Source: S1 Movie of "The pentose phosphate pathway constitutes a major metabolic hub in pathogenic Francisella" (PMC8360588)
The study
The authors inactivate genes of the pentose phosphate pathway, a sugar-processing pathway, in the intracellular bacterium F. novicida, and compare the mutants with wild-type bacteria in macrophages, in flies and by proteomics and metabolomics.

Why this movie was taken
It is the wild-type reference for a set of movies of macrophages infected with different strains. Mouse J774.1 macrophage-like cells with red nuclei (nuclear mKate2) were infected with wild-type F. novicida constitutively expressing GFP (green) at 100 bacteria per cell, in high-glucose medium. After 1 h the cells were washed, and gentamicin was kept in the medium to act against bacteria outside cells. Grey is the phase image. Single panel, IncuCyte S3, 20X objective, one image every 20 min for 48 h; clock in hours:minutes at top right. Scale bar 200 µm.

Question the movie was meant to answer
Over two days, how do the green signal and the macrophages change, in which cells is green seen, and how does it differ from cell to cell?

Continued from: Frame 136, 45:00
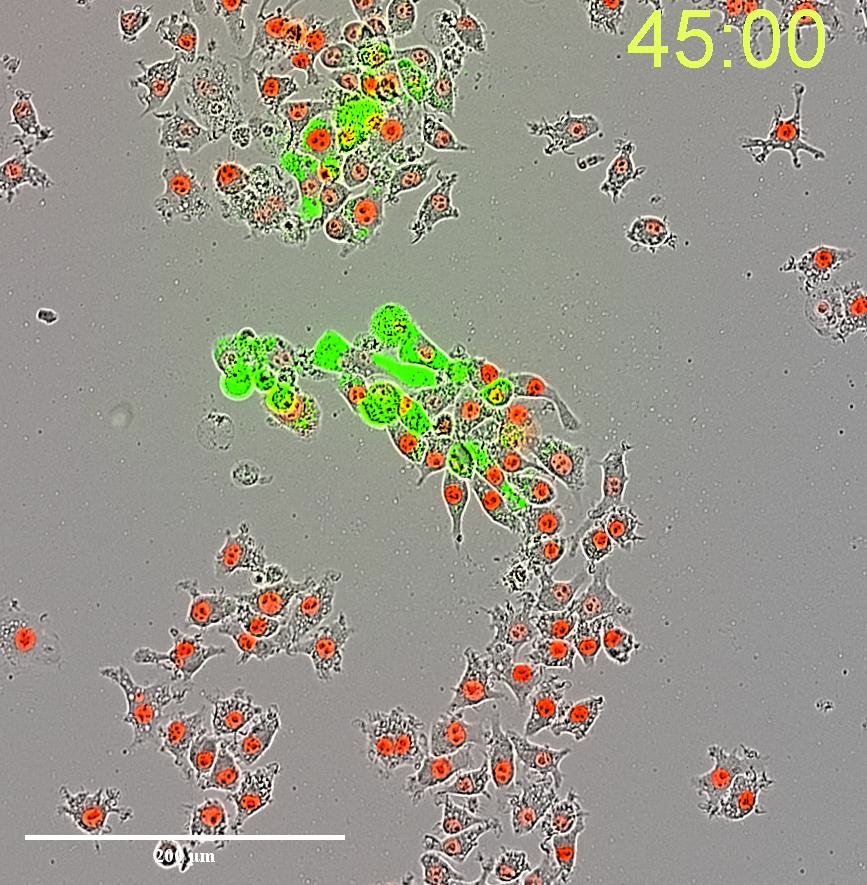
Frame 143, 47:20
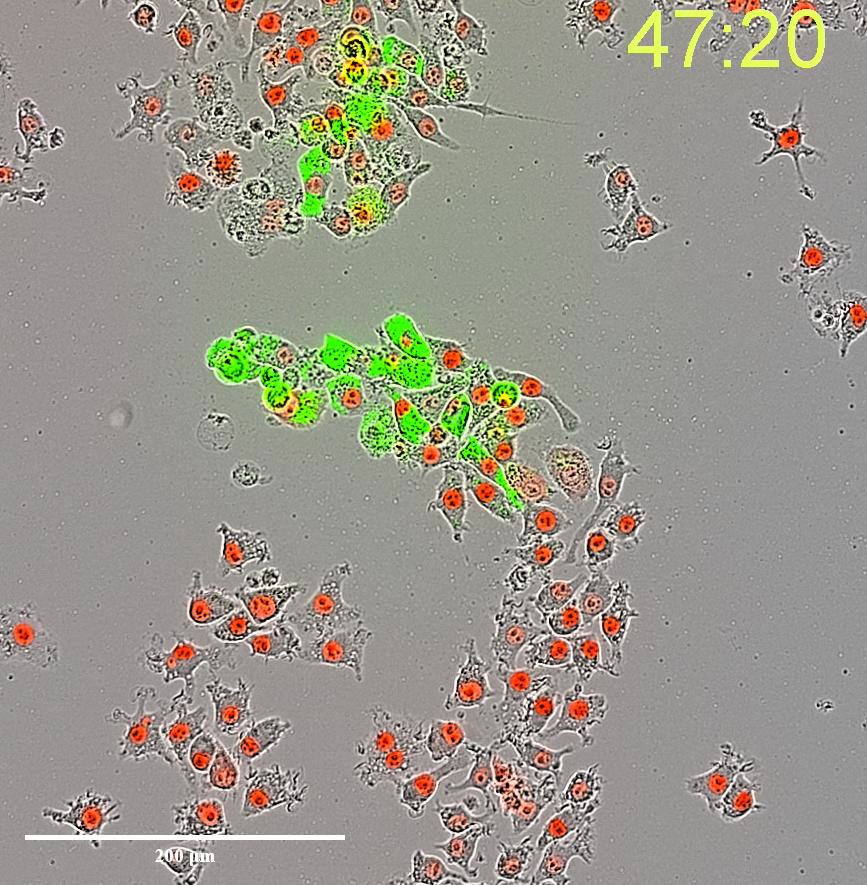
The two swollen hosts meet different ends. The lower one ruptures by 45:20: its sphere becomes a dim, granular remnant as GFP-positive specks scatter across the gap to the large cluster, then clear by 45:40. The upper sphere holds until 46:00. By 46:40 it has shrunk and turned granular while a macrophage stretches from the large cluster onto it. By 47:20 that macrophage has merged into the group and the sphere is gone, beside GFP-filled cells with visible nuclei. This suggests that a phagocyte was drawn to a failing host and helped engulf it, so bacteria could gain a recruit without crossing gentamicin-containing medium. Recruitment and uptake remain inferences.

Suspected lytic death widens among lightly loaded cells. At the large cluster's lower edge, one macrophage turns granular by 47:00 as mKate2 and GFP mix; two right of the central group do likewise by 47:20, with only faint GFP. A distant GFP-dark macrophage breaks into mKate2-positive fragments, more like apoptosis, from undetected infection or unrelated stress.

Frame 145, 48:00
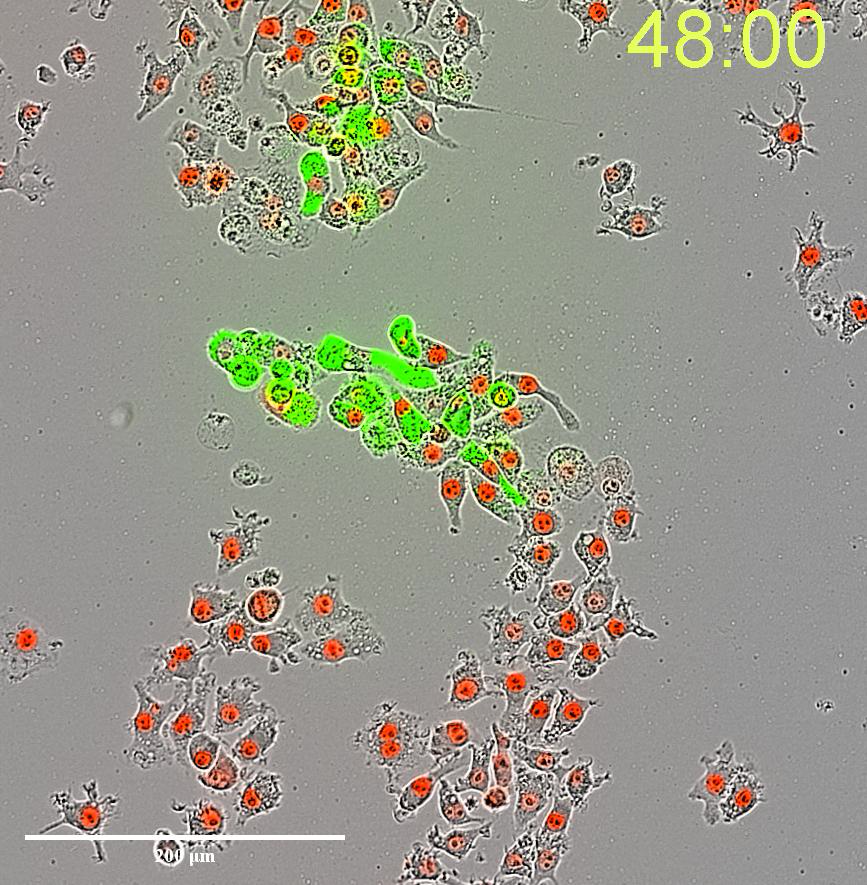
The run ends with suspected lytic death still spreading among macrophages with little visible infection. Right of the central group, one granular macrophage has rounded into a pale balloon by 47:40 with only a faint mKate2 remnant, and the other shrinks and fades. A spindle-shaped, GFP-dark neighbour is still extended at 47:40, then balloons by 48:00. A few undetected bacteria, or signals from the dying cells, could explain this; pyroptosis remains unproven.

Inside the central group, a GFP-rich body with little mKate2 rounds up against a nucleated host, probably another failing cell. Farther away, the mKate2-positive fragments condense to one small body against an elongated macrophage, suggesting clearance of an apoptotic corpse, while a GFP-dark macrophage rounds with mKate2 spread through it, as in mitotic entry.

After two days, strong GFP remains concentrated in contact-linked clusters, with load and fate differing sharply between neighbours. Most macrophages are GFP-dark and still outnumber the starting population, but death has overtaken division: detectable nuclei have fallen by roughly 15 to 25% since about 34:00. The part of the field with the large cluster lost about a third of its nuclei, whereas the macrophages far below the infected groups held steady.

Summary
*F. novicida* grows inside macrophages, its constitutive GFP roughly reporting bacterial load, while uninfected-looking hosts multiply around it. For the first 6 h no clear infection appeared, and mKate2-positive nuclei rose from about 30 to 50. By 12:00 one macrophage, faintly GFP-positive since about 06:00, was filling with GFP. It divided by 12:40, apparently passing bacteria to both daughters. These lost their nuclei by 21:40, and one burst at 23:00, leaving GFP patches in neighbours.

From about 19:40, infection spread locally, probably by inheritance, contact and engulfment of debris, followed by growth in new hosts. Lightly loaded cells also died abruptly, one as early as 18:20 and many from 34:00, suggesting lytic death. Heavily infected cells swelled and burst repeatedly: one sprayed specks at 39:20, and a giant sphere collapsed at 41:40, its remains apparently taken up by 42:20. Released specks dispersed without obvious new infections; gentamicin probably limits growth outside cells. Nuclei peaked near 34:00, then fell by roughly 15 to 25% by 48:00.

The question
GFP goes from no clear signal in nucleated macrophages (00:00) to one filled cell (12:00), a few cells (25:00) and crowded GFP-positive groups (34:40 to 48:00). It appears in rounded and spread living macrophages, dividing cells, nucleus-free spheres and dying remnants, often touching GFP-dark neighbours. Load ranges from specks to filled cells, and fate from division to bursting. Macrophages increase until about 34:00, then decline in and near the large cluster while distant ones hold steady. In the study's ΔrpiA movie, which began with more macrophages, GFP stays near background until about 36:00 and nuclei climb without such a fall, so in the wild type the loss probably follows bacterial growth.

The movie shows the time course and cell-to-cell differences clearly, but answers only partly which cells are infected: few bacteria may go undetected, GFP cannot show viability, overlap obscures location and can hide nuclei, and one field cannot give rates.

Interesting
First, loaded macrophages divide and seem to share bacteria (12:20 to 12:40; 25:40; 32:00), so host mitosis may expand infection without exposing bacteria to gentamicin. I am fairly confident of division, less so of inheritance. Faster confocal imaging of bacteria and chromatin, with and without a mitotic blocker, would test it.

Second, macrophages with little or no GFP leak mKate2 and become ghosts, mostly near infected ones (18:20; 34:00 to 34:40; 37:00; 43:20; 47:20 to 48:00). AIM2-driven pyroptosis from few bacteria, or toxicity from dying neighbours, could explain this. Swelling and leakage are clear; the mechanism is uncertain. Propidium iodide, single-bacterium imaging and AIM2- or gasdermin D-deficient macrophages would help.

Third, nucleus-free, GFP-filled bodies persist for hours, and living macrophages touch or apparently engulf remains (21:40 onward; 41:40 to 42:20; 46:40 to 47:20). An inclusion like that of a binucleate host turned up inside another macrophage by 42:20, and this scavenger later brightened. Corpses may shelter bacteria and infect their scavengers. I am fairly sure of uptake, but unsure that it transmits live bacteria. Viability reporters, blocking engulfment, and adding isolated corpses to differently labelled macrophages would test this.

